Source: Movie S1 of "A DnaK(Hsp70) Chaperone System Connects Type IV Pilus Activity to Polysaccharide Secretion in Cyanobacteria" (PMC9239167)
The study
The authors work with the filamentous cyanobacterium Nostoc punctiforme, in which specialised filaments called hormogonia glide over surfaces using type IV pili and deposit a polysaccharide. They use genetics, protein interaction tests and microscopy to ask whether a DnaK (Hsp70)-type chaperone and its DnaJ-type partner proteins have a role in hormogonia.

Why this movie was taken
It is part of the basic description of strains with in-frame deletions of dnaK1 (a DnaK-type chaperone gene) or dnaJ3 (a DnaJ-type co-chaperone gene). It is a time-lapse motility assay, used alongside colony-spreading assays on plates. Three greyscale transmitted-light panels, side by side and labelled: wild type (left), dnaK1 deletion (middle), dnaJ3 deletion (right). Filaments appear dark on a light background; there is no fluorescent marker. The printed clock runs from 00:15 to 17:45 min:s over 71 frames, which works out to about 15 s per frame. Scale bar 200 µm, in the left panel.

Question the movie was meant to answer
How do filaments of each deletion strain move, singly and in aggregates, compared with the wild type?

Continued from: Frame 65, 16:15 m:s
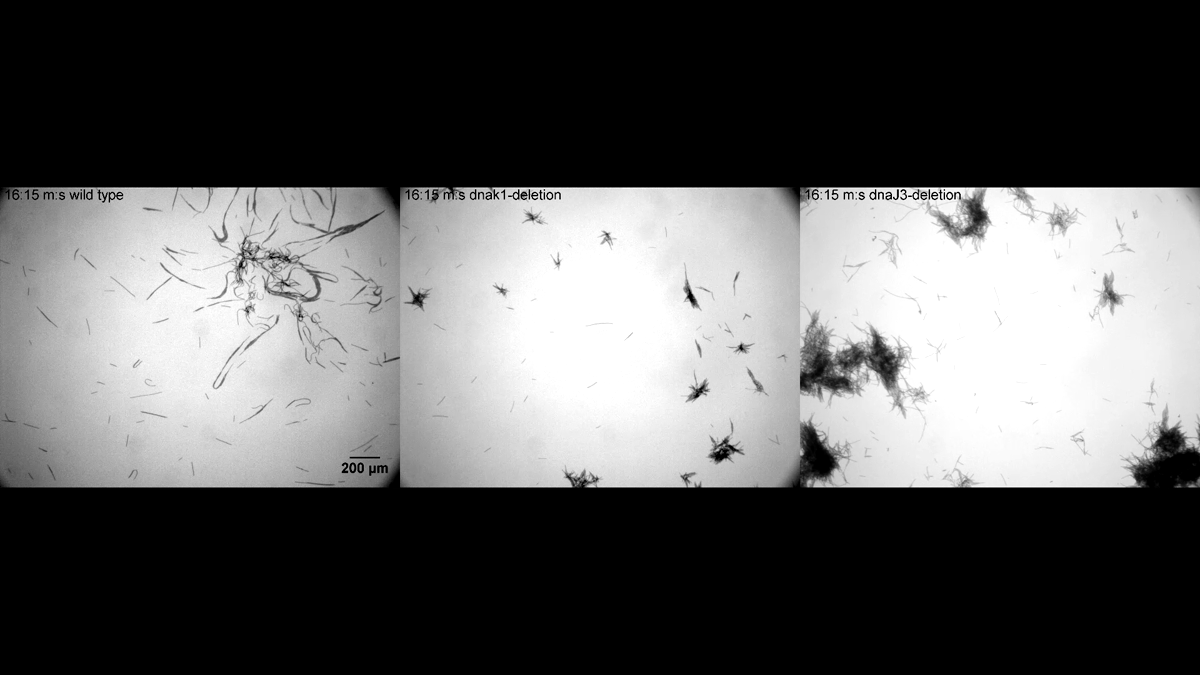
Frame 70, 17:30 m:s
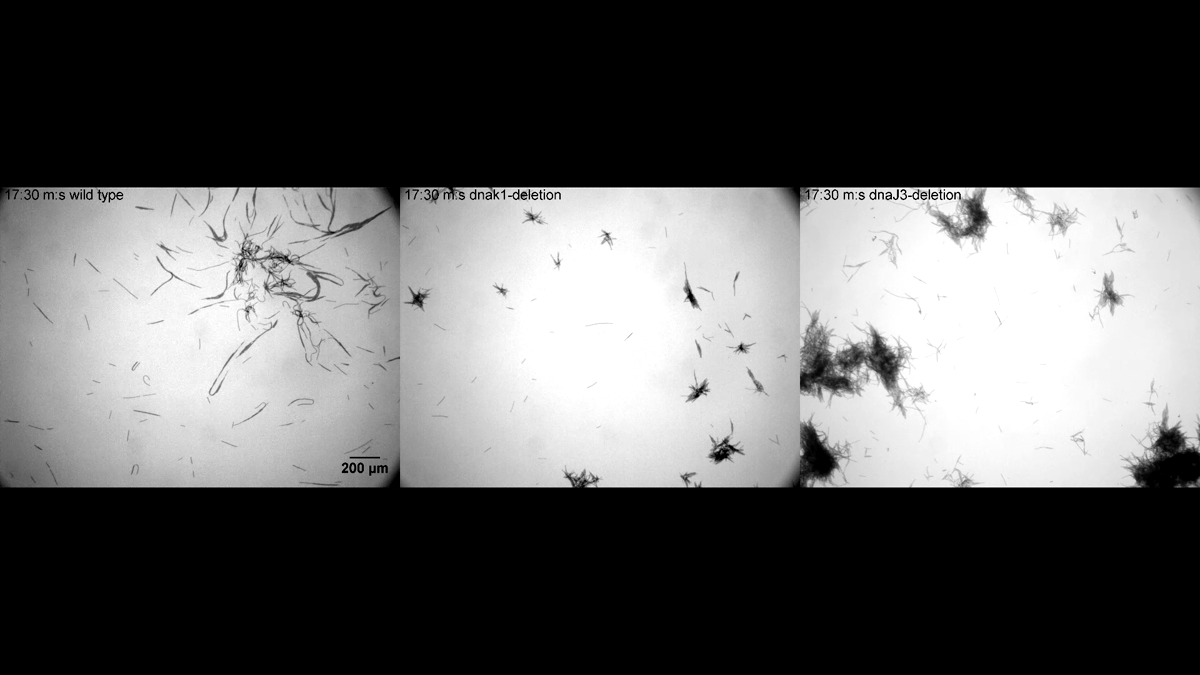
Wild-type hormogonia respond to contact in different ways. On the core's outer flank, a filament whose tip had just touched a long curved chain kept pushing until the tip bent and lay along the chain, turned the way the chain is travelling. This directly supports the idea that filaments align on contact, probably because the chain deflects the tip while trailing cells keep driving it and polysaccharide helps hold it there. Nearby, a leading chain and the bundle behind it have closed their gap and advanced together by about 40 µm. Two short filaments have instead slid toward each other from opposite directions and now lie side by side, so meeting partners need not share a polarity.

The large hairpin's tip has advanced another 50 µm (about 0.7 µm/s), so gliding has not visibly run down.

The dnaK1- and dnaJ3-deletion singles show no displacement, and the spreading of their clumps has almost stopped, with no filaments released. Lone filaments that cannot glide cannot seek contacts, which may confine any sliding to neighbours already touching; the failed step remains unresolved.

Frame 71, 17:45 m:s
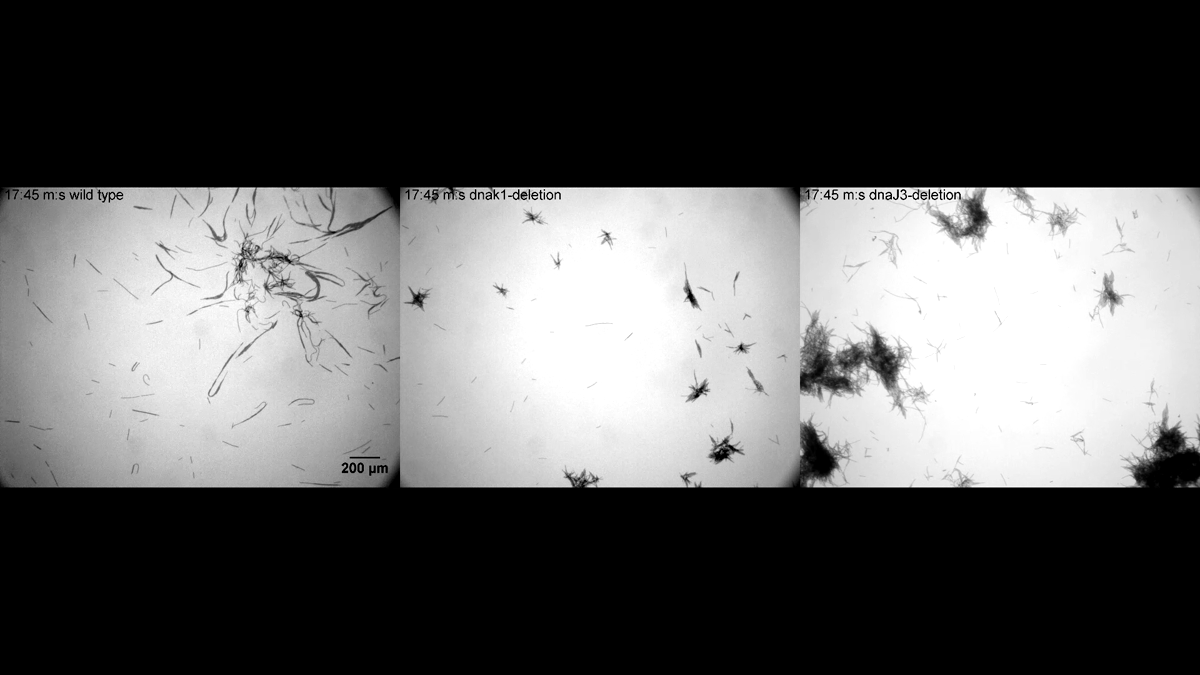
Wild-type hormogonia are still gliding at the end of the movie, in groups and alone, so their motility lasted throughout. The large hairpin's bend and the free rear end of its shorter limb both advanced about 10 µm, near the earlier 0.7 µm/s. This supports chains within it driving it as a unit. Its bend has nearly reached a short filament ahead that moved only about 2 µm; such unequal speeds, with other filaments moving in opposite directions, argue against flow carrying the hairpin. Among the singles, most slipped several micrometres along their axes, some in opposite directions, whereas several short ones held still, so not every wild-type filament is active at once.

The dnaK1- and dnaJ3-deletion filaments do not move in this last interval, singly or in clumps. Across the movie their singles never glided, while their clumps slowly lengthened and spread in place. The matching behaviour fits a DnaK1–DnaJ3 partnership needed for gliding. Slow sliding only where filaments touch would suit weak motors or, more probably, working motors without enough polysaccharide to grip, but the movie cannot identify the client or show that the proteins interact.

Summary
Hormogonia are chains of cells that, from earlier work, are pulled along surfaces by type IV pili and depend on a secreted polysaccharide, probably as something for the pili to grip (PMC12288463). Most wild-type singles slipped along their own axes from 00:30, by about 4 µm per 15 s and the fastest at about 0.6 µm/s, some in opposite directions, which argues against drift. By 04:00 the looped aggregate was being remodelled, and by 07:00 its core had loosened and tapered bundles pointed outward. From 10:15 to 16:15, filaments joined into streams and thick curved bundles while links between other bundles broke, so cohesion was strong but reversible. A large hairpin advanced bend-first at about 0.7 µm/s, and gliding continued to 17:45.

Single dnaK1- and dnaJ3-deletion filaments did not glide. Their clumps neither travelled nor released filaments, but slowly rearranged: dnaK1-deletion spindles lengthened by 50 to 60 µm, and one dnaJ3-deletion clump spread by about 30% in area as tapered lobes grew and its dense centre thinned. Most of this happened between about 04:00 and 13:00, at roughly 0.05 to 0.2 µm/s. Both proteins therefore support a step needed for effective gliding, while some sliding between touching filaments probably survives.

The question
The movie answers the question clearly for singles: wild-type filaments glide, and neither deletion strain shows detectable gliding alone. In aggregates the strains differ in degree: wild-type filaments disperse and form travelling bundles, while mutant filaments only shift within clumps that stay put. Comparing 00:15 with 07:00 and 17:45 shows both. Isolated mutant filaments are still too, so entanglement cannot be the whole cause. Because the singles stay still while nearby clumps change, focus or stage drift cannot explain the clumps.

It answers the role of the chaperones only partly. Loss of all motor force fits poorly if the clump movement is active, and missing grip, for example too little polysaccharide, fits better. Later work describes motility in these mutants as strongly reduced but not abolished, with less polysaccharide and pili still functional (PMC11407516). The movie itself shows one field per strain, with unequal clumping and no complemented strain, and cannot reveal the failed step or whether the proteins interact.

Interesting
1. Wild-type singles and bundles travel as hairpins, bend-first. Trailing cells may push past a stalled tip, or both limbs may drive toward the bend. The motion is clear; the cause is a guess. Imaging a tagged pilus motor or polarity protein in both limbs would test it.

2. Wild-type filaments disperse and bundle at once, and a filament tip bent to follow a chain (17:30). Shared polysaccharide may guide alignment while gliding force breaks weaker contacts. I am fairly sure of the behaviour, less of the mechanism. Lectin staining and polysaccharide-deficient mutants that can still move would test it.

3. Mutant filaments move only where they touch: clumps, and even a small dnaJ3-deletion bundle, lengthen along their filaments while lone filaments stay still. Pili may pull on a neighbour's surface or on polysaccharide trapped between filaments; relaxation of strained filaments is the main alternative. I am confident of the movement, less that it is active. A strain lacking pili would test for passive relaxation, and adding medium from wild-type hormogonia, which restores motility to polysaccharide-deficient mutants (PMC12188702), would test for missing grip.

